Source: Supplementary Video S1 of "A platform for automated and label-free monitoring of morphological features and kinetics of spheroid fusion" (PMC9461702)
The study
The authors place pairs of small spheroids (about 100 human periosteum-derived cells each, cultured 1 to 21 days in chondrogenic medium containing a ROCK inhibitor) in agarose microwells, film them label-free, and use software to measure each pair's ("doublet's") shape over time.

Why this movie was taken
It shows the measurements for a single doublet; its cell pool and culture age are not stated. Top centre: bright-field image (4x objective), with the software's segmentation mask in green (not a fluorescent marker). Bottom centre: the doublet rotated to horizontal, with extracted features drawn on it; apparently red is doublet length, black contact length, light blue spheroid widths and yellow intersphere angles. Side panels plot area, length, roundness, normalized contact length with spheroid widths, intersphere angles, and a histogram of rotation. Images were taken every 5 min for about 29 h, starting about 1 h after set-up, at 37°C. Scale bar 100 µm.

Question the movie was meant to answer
How do the outline, size, contact region and orientation of one spheroid pair behave over time, and can software follow them?

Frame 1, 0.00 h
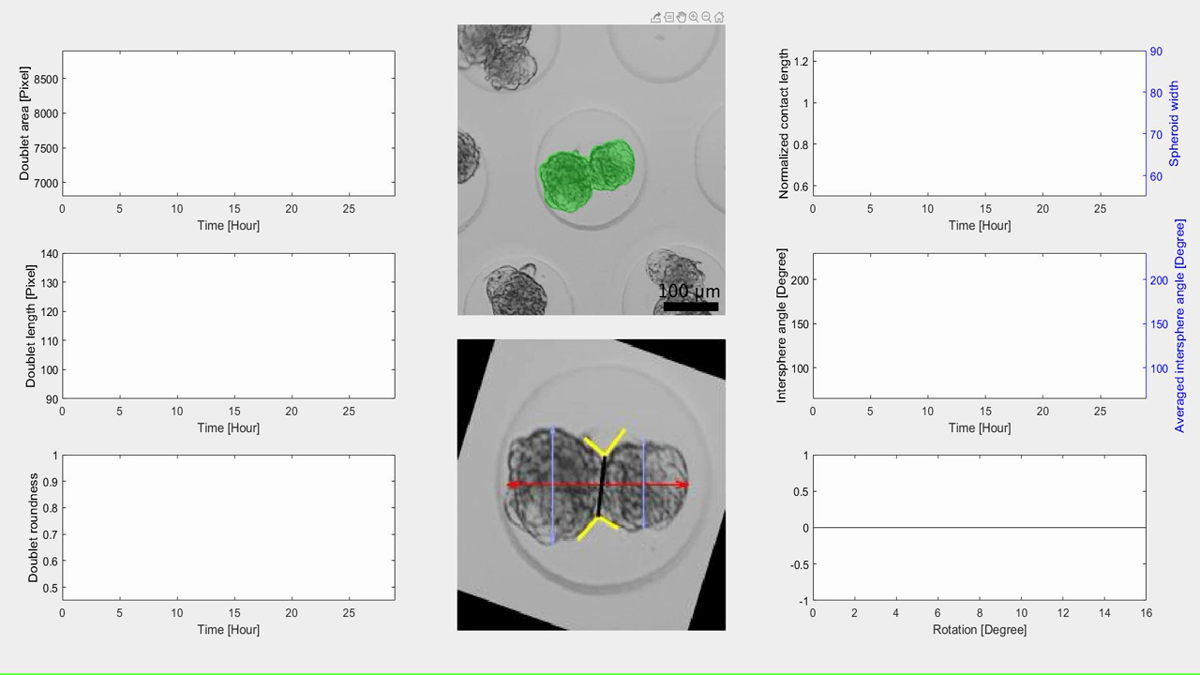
Two microtissues of periosteum-derived progenitor cells are at an early stage of fusion. Each spheroid is a cohesive ball of about 100 cells, held together by cell-cell adhesions and, increasingly with chondrogenic culture, by secreted matrix. Agarose offers the cells almost nothing to grip, so they can adhere essentially only to one another. In other cell aggregates, adhesion and cortical actomyosin tension act together like a surface tension: the contact widens, the notches fill in and the pair rounds up, while viscosity, cell jamming or stiff matrix slow or arrest this. ROCK inhibitor, present during preculture, lowers myosin contractility and probably affects that balance. The measurements will test how far this pair progresses, with a widening neck, shortening axis and opening intersphere angles as the signs of fusion.

About an hour after set-up, the spheroids already share a contact, but it is clearly narrower than either body, and sharp notches flank it on both sides, so each keeps its own outline. One partner is larger, so the two are unequal in size. Rounded cells bulge from both surfaces, suggesting that the outer cells are not compacted into a smooth, taut layer. Bright field shows outlines, not whether cells have crossed the junction.

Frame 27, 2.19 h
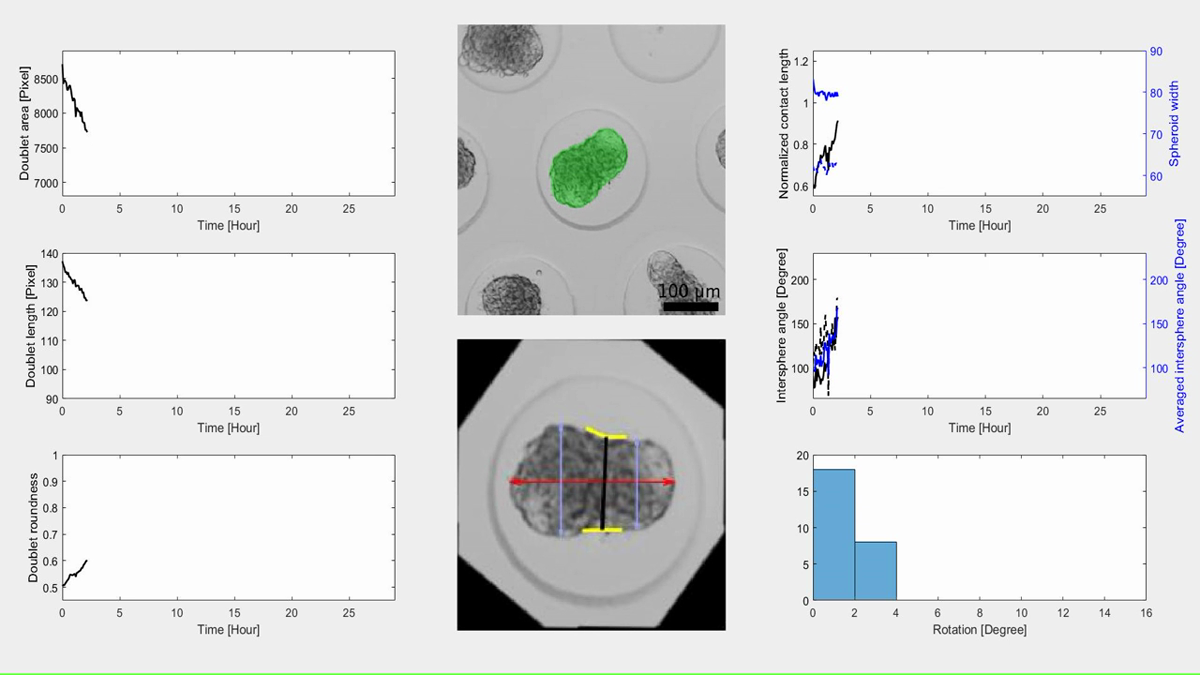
The pair is fusing quickly, as adhesion replaces free cell surface with cell-cell contact and draws the two bodies into one mass. In about two hours the normalized contact rises from roughly 0.6 to 0.9, the average intersphere angle opens from about 105° to over 150°, and the doublet shortens by about a tenth. One flank is now nearly straight, while a shallow notch persists on the other.

Projected area falls about 11%. Rounding at constant volume would lower it too, but the spheroids barely change in width, so filling of the notches may not absorb all the lost length. Some compaction, or thickening out of the plane, is probable. The bulging surface cells flatten into a smoother outline, favouring compaction, perhaps through stronger adhesion and actomyosin tension; the movie does not measure either.

The whole pair also turns gradually within its well, consistent with weak anchorage to agarose, by no more than 4° per recorded step.

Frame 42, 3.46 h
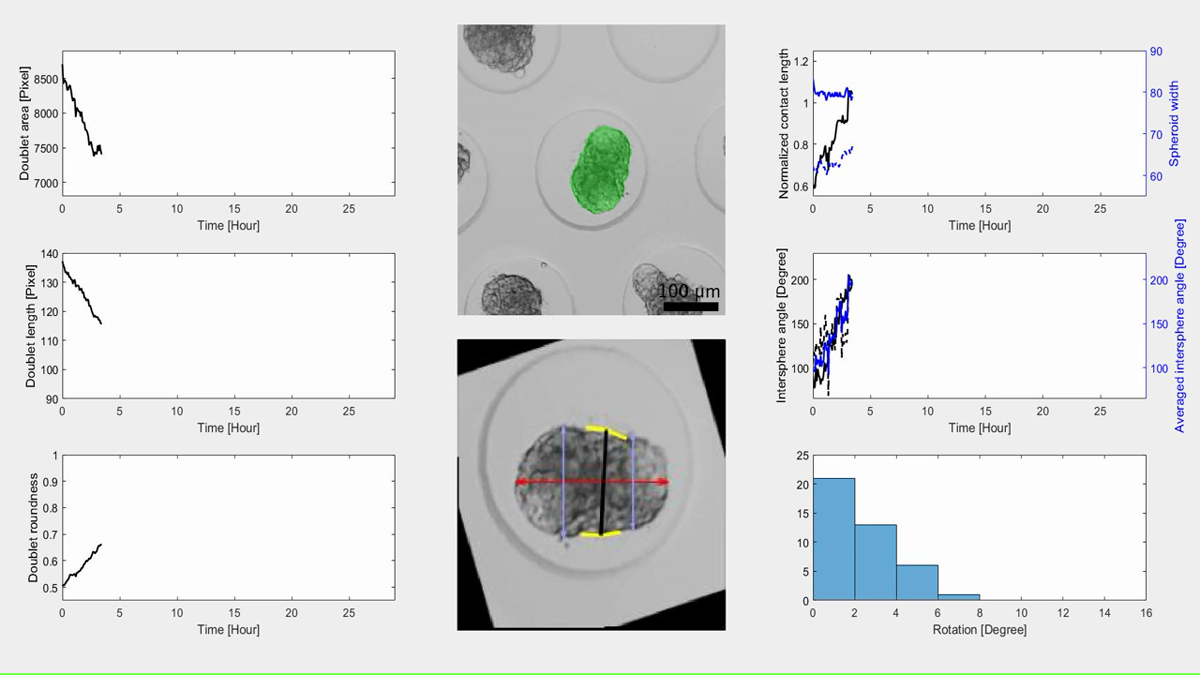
The neck has nearly disappeared, and the pair is passing from contact growth to rounding as one pear-shaped body. Normalized contact goes from about 0.9 to above 1, and the average intersphere angle passes 180° to nearly 200°, meaning the flanks now bow outward instead of notching. The smaller spheroid broadens from about 62 to 66 while the larger stays near 80, so length is now being converted partly into width, as expected if surface tension drives rounding. Length falls to about 115 and roundness reaches 0.66, while the area loss slows after about 3 h, suggesting that early compaction or out-of-plane thickening is easing.

Closure is not smooth: one notch reappears from about 2.6 to 3.0 h, then fills. A surface cell moving in or out of the mask there probably explains some of the last jump in contact, and perhaps the earlier straight flank. The pair also turns more, in steps up to 6–8° and with some swinging back, so it remains weakly held.

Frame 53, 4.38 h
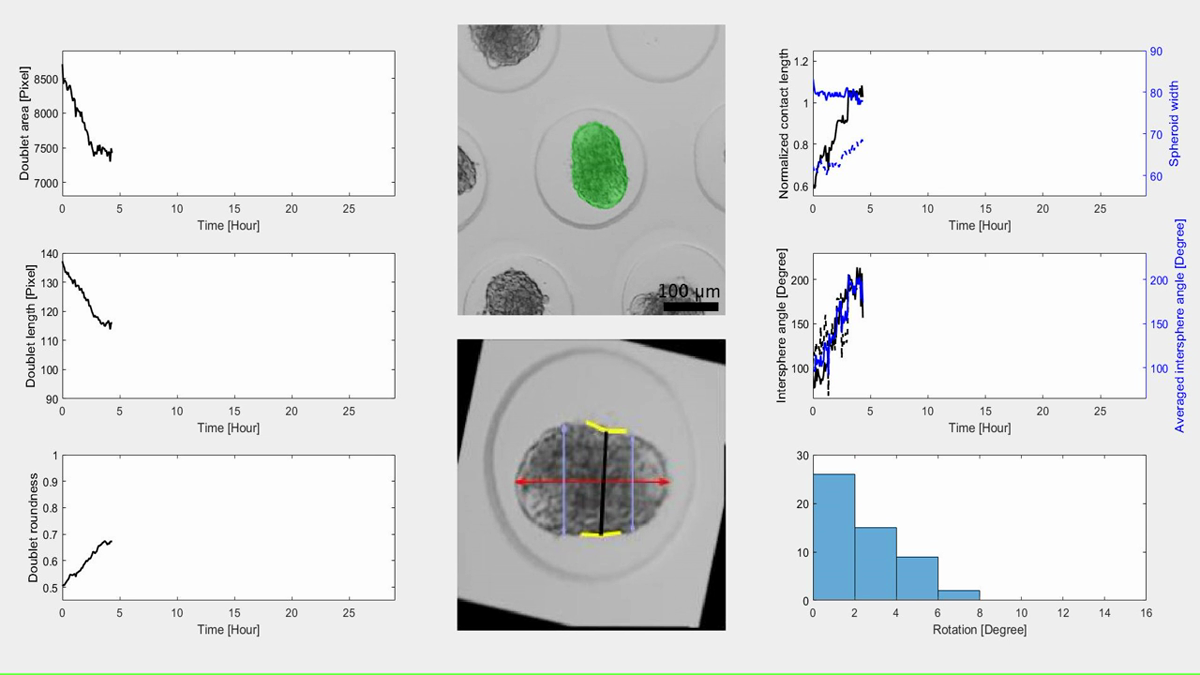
Rounding slows to a near standstill, so the pair is for now one stubby, slightly tapered body. Length stops falling at about 115 to 116 after roughly 3.8 h, roundness levels off near 0.67, and area only fluctuates around 7,400, so the loss of projected area has at least paused.

With the sharp notches gone, differences in surface curvature are smaller, leaving less force to drive flow. Crowded cells and any matrix between them probably resist the slower rearrangement still needed to round up, though half an hour cannot separate a pause from arrest.

The body is still evening out: the smaller end widens from about 66 to 68 while the larger slips from 80 to 78. Cells may be shifting along the body, but single cells cannot be followed here.

One intersphere angle peaks above 210°, then drops to about 155° as that flank dips slightly. On so flat a flank, one bulging cell could do this, so it is not evidence of separation. The pair also keeps turning, mostly in small steps.

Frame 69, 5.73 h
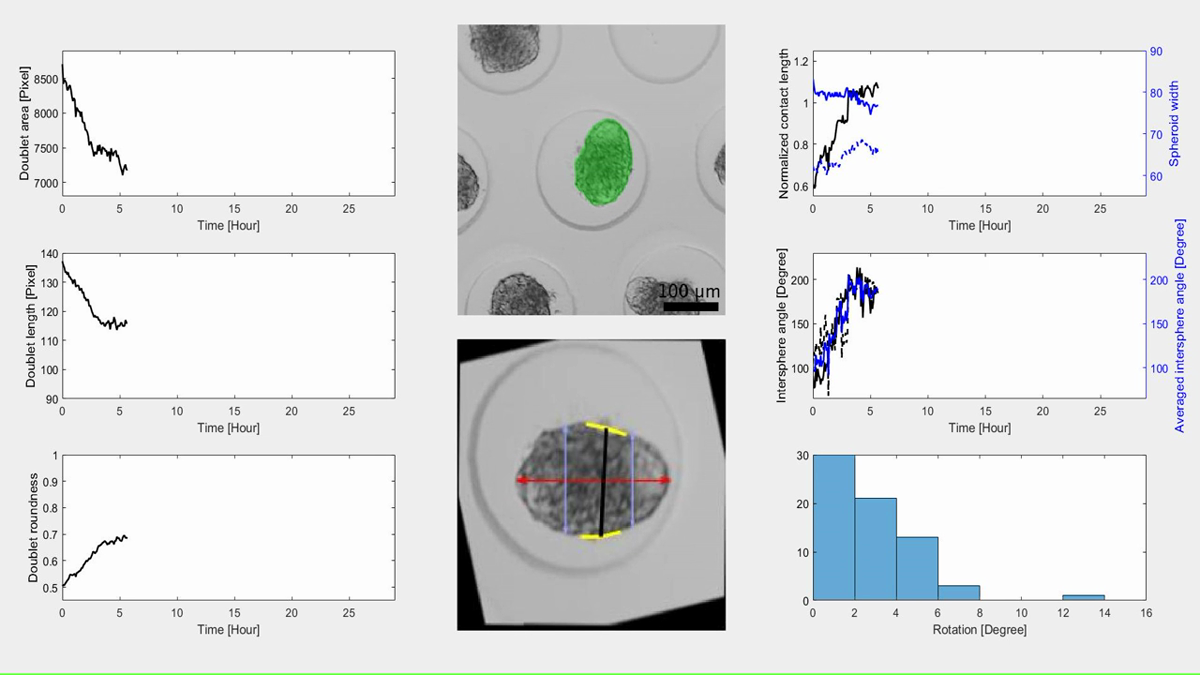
The pair is still one stubby, tapered body, and its projected area shrinks again without further shortening. Its length holds near 115 to 116, while the smaller end narrows from about 68 to 66 and the larger dips to about 75 before recovering to 77. Projected area falls from about 7,400 to 7,200, mostly near 5 h; the broadening of the smaller end has also partly reversed.

In-plane rounding cannot explain narrowing at constant length. Compaction or thickening out of the plane could, but so could the body rolling to show a different profile: a single 12–14° step, the largest yet, falls close to the drop in area, as the body reverses its turning. Small bodies beside one flank, probably loose cells or debris, may also fall outside the mask.

The average intersphere angle settles near 190° and the dipped flank straightens again, supporting a transient surface bulge rather than separation. Roundness follows the ratio of the body's two axes, and it only creeps from 0.67 to about 0.69, so little real rounding is added.

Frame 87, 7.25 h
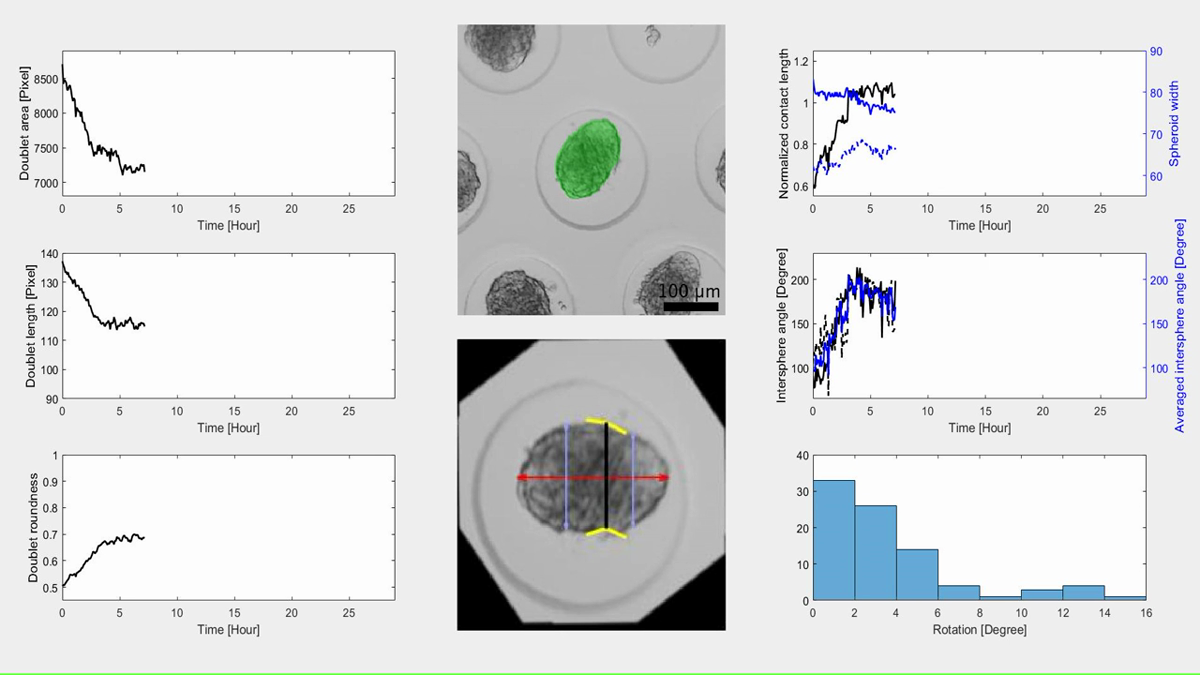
The pair is paused in shape but restless in position: its cells are not shortening it, yet the whole body swings back and forth in its well. It turns one way, back by about 6.5 h, then more slowly forward again. About half the new steps exceed 6°, reaching 14–16°. A neighbouring pair keeps turning in one direction while this one reverses, which argues against shared drift or flow. Surface cells pulling or crawling on neighbours or agarose could drive it, but no protrusions can be resolved.

Area stays near 7,200, length near 115–116 and roundness near 0.69. Since area holds through these swings, the earlier idea that the area drop reflected a changed profile during turning is weaker, though rolling about the long axis remains possible.

The larger end slips from about 77 to 75 while the smaller stays near 66–67, so the body still evens out slightly. One flank dips again at about 7 h, pulling the average angle below 180°; with contact still above 1, this is probably surface cell movement, not separation.

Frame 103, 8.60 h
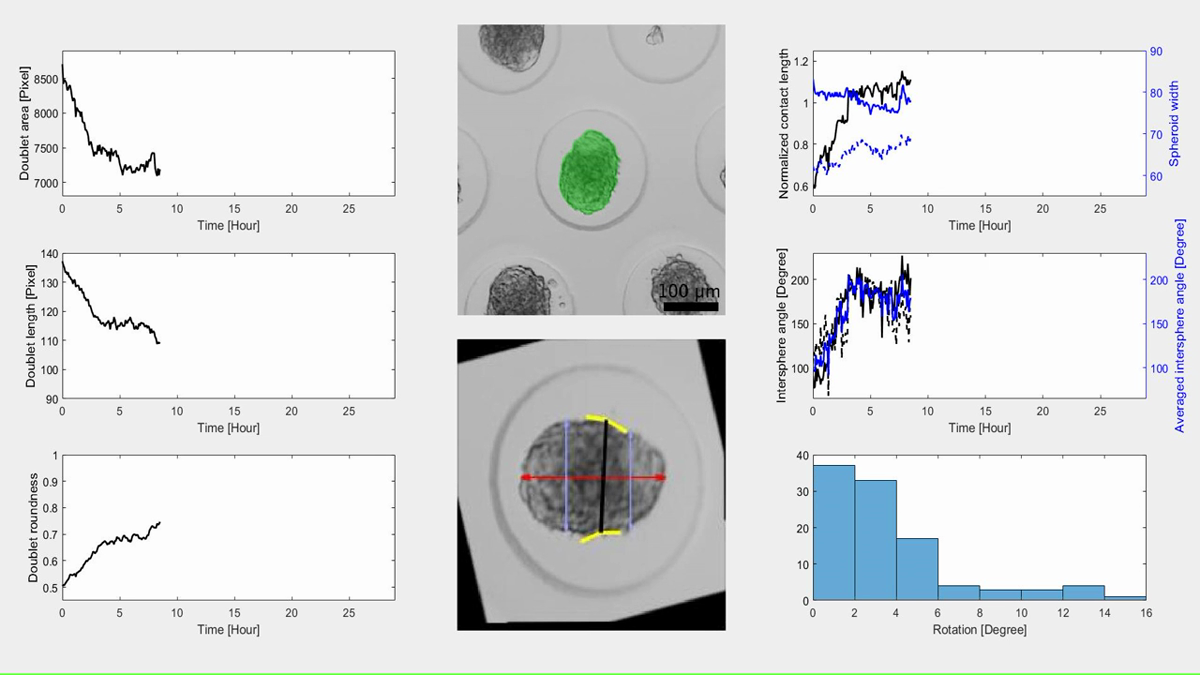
The pair starts shortening again, so the long plateau was a pause. After hours near 115, length falls to about 109, with the smaller end broadening from about 67 to 69 and roundness rising from 0.69 to 0.74. Shortening with widening fits renewed rounding, perhaps because cells or matrix that had blocked rearrangement yielded. Tilting out of the plane could also shorten the profile, but would not by itself explain the widening.

Part of the gain comes from the surface: a small rounded body, a protruding cell or bleb, pushes out from the larger end's flank from about 7.7 h and is no longer distinct by 8.6 h. Its passage probably contributes to the larger end's width peak near 81, now about 78, and to the area bump near 7,400, now about 7,150. Retraction, reabsorption and exclusion from the mask cannot be distinguished.

Turning is calmer: 14 of 16 new steps stay below 6°.

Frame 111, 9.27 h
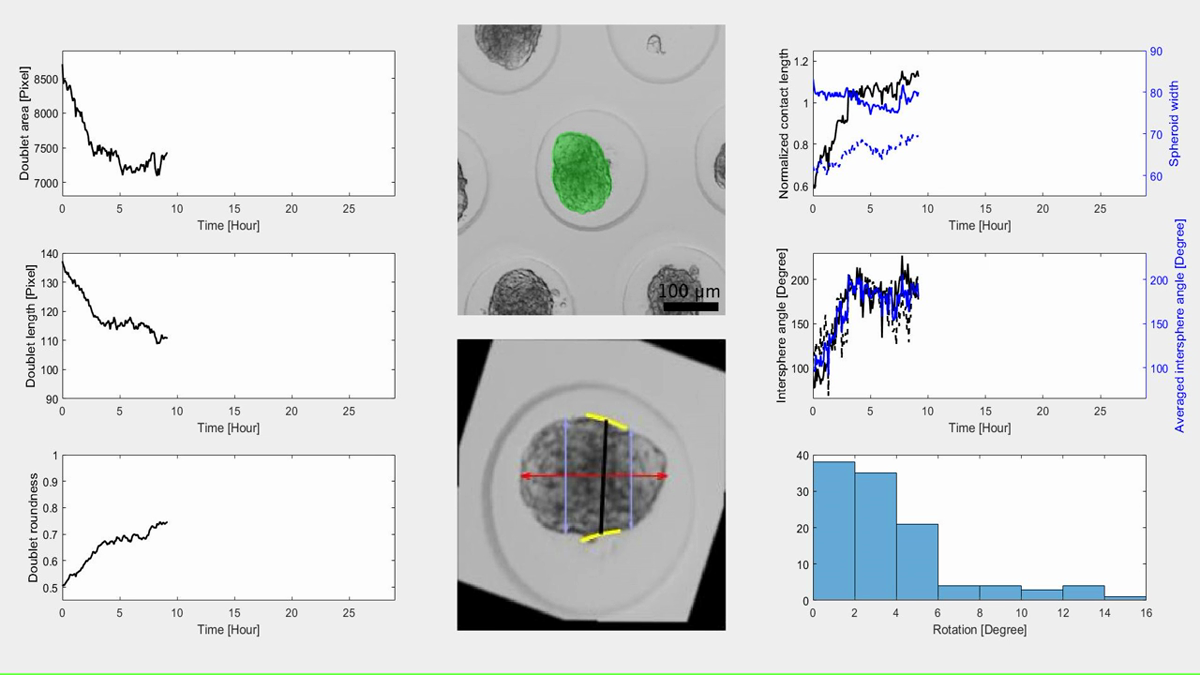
The pair keeps the rounding it has gained but adds little more, while its cells or their surroundings now turn it steadily rather than back and forth. The body swings about 30° in one direction in 40 minutes. Half of the eight new steps are 4–6° and only one is larger, so small steps add up because they share a direction. This persistence suggests a lasting imbalance in surface traction or slow fluid movement, but no protrusions can be resolved to tell which.

Projected area rebounds from about 7,150 to 7,400 as length rises from 109 to 111 and both ends widen slightly, to about 80 and 70. Growth along both axes is not rounding in the plane. Slight flattening, rolling or surface cells re-entering the mask could explain it. The low of 109 was therefore partly transient, but length stays below its 115 plateau and roundness holds near 0.74, so some real rounding remains. The smaller end is still tapered, so fusion is incomplete in shape.

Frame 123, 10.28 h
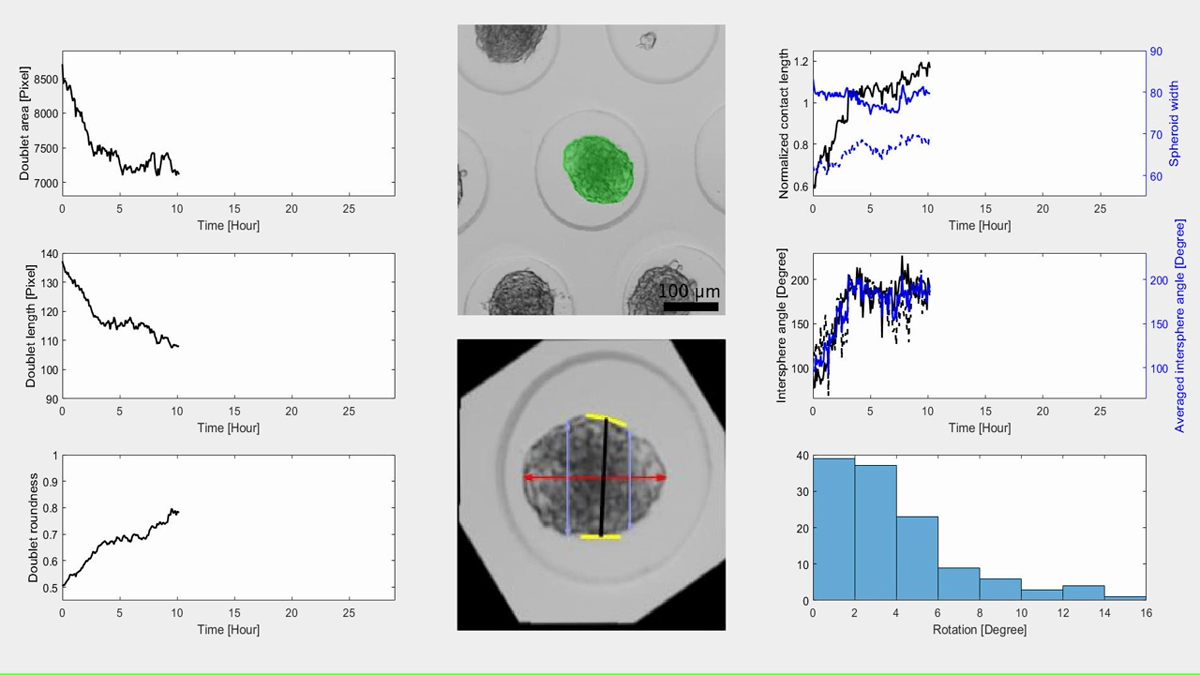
The pair resumes rounding in a short burst and then slows. Roundness climbs from 0.74 to about 0.78 by roughly 9.7 h and then nearly holds, while length falls from 111 to 108, just below its earlier brief low. Fusion thus advances in bouts, as if cells or matrix resist and then yield, though the movie cannot show what gives way.

Length is not simply becoming width: the larger end stays near 80, the smaller slips from about 70 to 68, and area drops back to about 7,150. Compaction, thickening out of the plane or rolling could do this. One flank also loses its slight bend by 9.8 h, as faint material beside it, probably loose cells or debris, fades afterwards.

Turning quickens, with 7 of 12 new steps between 6° and 10°, although a rounder body has a less certain long axis, which may inflate these steps. The smaller end is still tapered.

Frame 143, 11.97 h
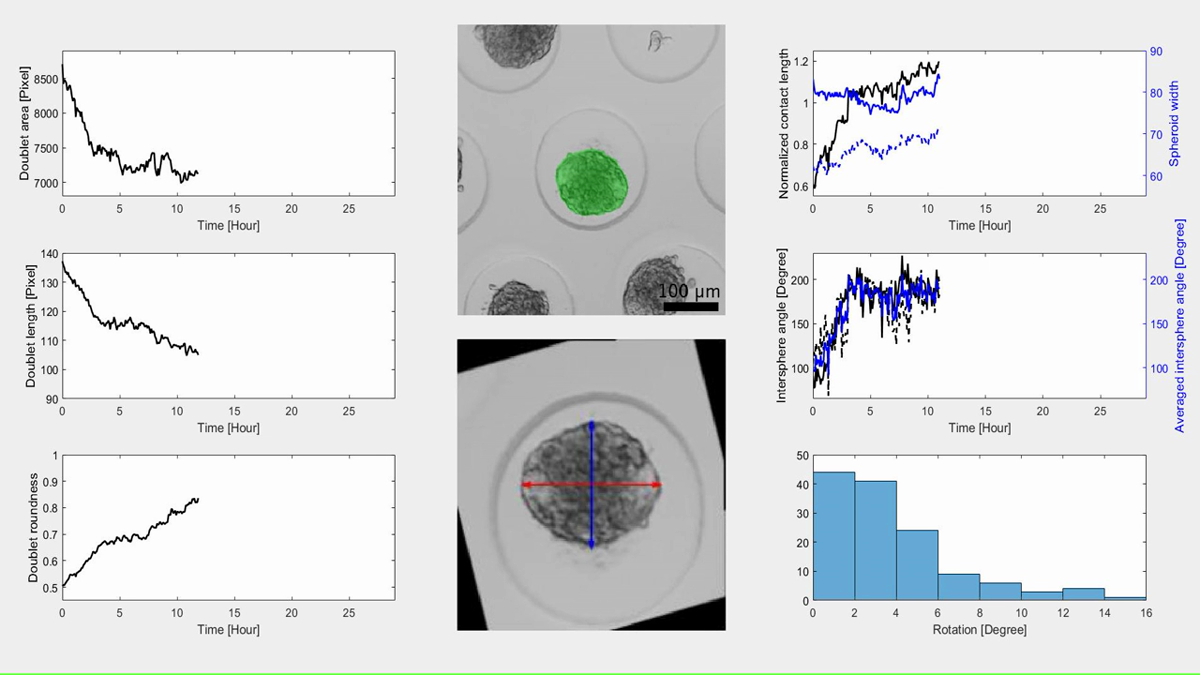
The pair has rounded until its two parents can no longer be told apart by outline, so their unequal sizes no longer shape the body. Roundness climbs from 0.78 to about 0.83 while length falls from 108 to about 105. By about 11 h the larger end widens from 80 to 84 and the smaller from 68 to 71; the smaller end then catches up, and by about 11.6 h the two ends are equally broad. Projected area dips briefly near 7,000 but ends almost unchanged. This time length is becoming width, as expected of surface-tension-driven rounding.

After about 11.1 h the software drops contact, partner widths and angles for one length and one width, probably because roundness passed 0.8. This does not show that the two cell populations have mixed inside, and the body is still oval.

The ten or so steps recorded before that switch are all below 6°, so the quicker turning did not last. The body then shifts toward one well wall, with faint loose material along its trailing flank. Neighbours move differently, so local traction or fluid movement is likelier than shared drift.

